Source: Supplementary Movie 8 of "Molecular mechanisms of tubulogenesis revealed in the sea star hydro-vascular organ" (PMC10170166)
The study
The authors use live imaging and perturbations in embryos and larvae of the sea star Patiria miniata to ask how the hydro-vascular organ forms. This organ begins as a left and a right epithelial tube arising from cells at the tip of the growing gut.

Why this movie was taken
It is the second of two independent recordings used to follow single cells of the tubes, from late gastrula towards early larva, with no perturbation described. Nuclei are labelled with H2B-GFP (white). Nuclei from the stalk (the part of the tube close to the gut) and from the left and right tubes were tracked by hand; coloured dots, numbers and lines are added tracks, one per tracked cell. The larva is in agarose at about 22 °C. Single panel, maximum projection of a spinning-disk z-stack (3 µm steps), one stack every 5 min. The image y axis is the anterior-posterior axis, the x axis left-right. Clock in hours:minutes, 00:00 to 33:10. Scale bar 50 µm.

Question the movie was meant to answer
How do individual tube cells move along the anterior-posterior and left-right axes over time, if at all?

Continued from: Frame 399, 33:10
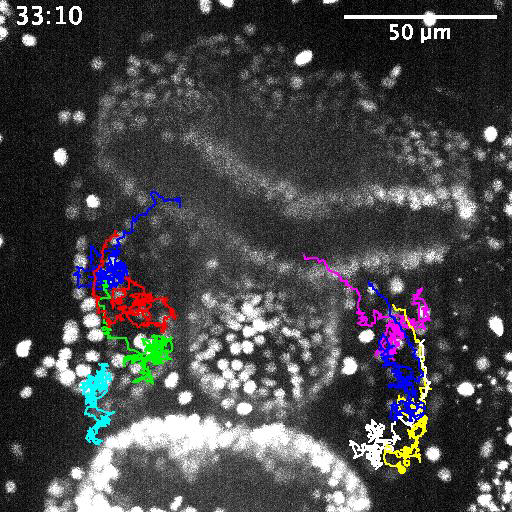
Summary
The hydro-vascular organ begins as an epithelial cap with two short shoulders (00:00) and lengthens posteriorly beside the gut while its cells move along its walls. Flow is strongest before about 05:00. By 05:05 tracked cells have gone roughly 16–30 µm posteriorly from the start, and crown cells 1 and 5 also about 20 µm laterally. Neighbours largely keep their order, which favours collective migration of an intact sheet. Untracked cells of the cap and tubes also divide (01:45, 09:35, 12:35, 13:25, 30:30), so proliferation adds cells, though its rate is unmeasured.

Flow nearly stops by 08:20. It returns briefly on cell 5's tube around 14:50, 23:55 and 30:30, between reversals and local shuffling. Cell 5's tube tip ends only about 20 µm further back, so many cells are redistributed within the wall and do not add length.

From about 05:50 a separate sheet of small nuclei appears anterior to the tubes and opens into a broad depression, most probably the mouth. By 33:10 successive mouth, foregut and stomach compartments are recognisable. Tilting contributes to these appearances.

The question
Partly answered. Tube cells do move. The dominant early motion is posterior on both sides, with a lateral component for cells starting near the crown (compare 00:00 with 05:05). Later paths are slower, individual and reversible in both axes, as the tangled tracks at 21:40 and 33:10 show. The two tubes then differ: after 05:05 cells 5–8 gain roughly another 10–25 µm posteriorly, whereas cells 1–3 gain almost nothing and cell 4 goes back. Net displacement nevertheless remains posterior: cell 6 ends about 54 µm behind its start, cells 7 and 8 about 35–40 µm, cell 5 almost 30 µm, cells 1, 2 and 3 about 20–25 µm, and cell 4 only about 5 µm. Left-right displacement varies, with cells 1 and 5 ending laterally and cells 2 and 7 medially. Few cells, projection, possible tilt and unidentified stalk tracks limit the comparison.

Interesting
First, cell 4 moves posteriorly until about 09:00, then returns anteriorly by about 20 µm, mostly before 19:00, while its tube persists. Cells may circulate within the wall or slide around it. I am confident of the return, but not of its cause. Three-dimensional tracking with membrane labelling, relative to gut landmarks, would test this.

Second, cell 7 leads cell 6 at 05:05, but by 33:10 cell 6 lies further posterior and cell 7 medial. Cells may pass around the tip onto the inner wall, so the tip need not be a fixed leader population. Confidence is moderate, because local intercalation could look similar. Photoconverting tip cells and following them in depth would distinguish these.

Third, free nuclei become more numerous anterior to the crown between 02:20 and 05:05 as the crown thins. The cap may release mesenchyme while forming tubes. Confidence is moderate: another recording in this study follows cells leaving the anterior side of the tubes, and mesenchyme buds from the archenteron tip in another sea star (PMC8427176), but no leaving cell is tracked here. Photoconverting crown nuclei and imaging basement membrane would reveal ingression.

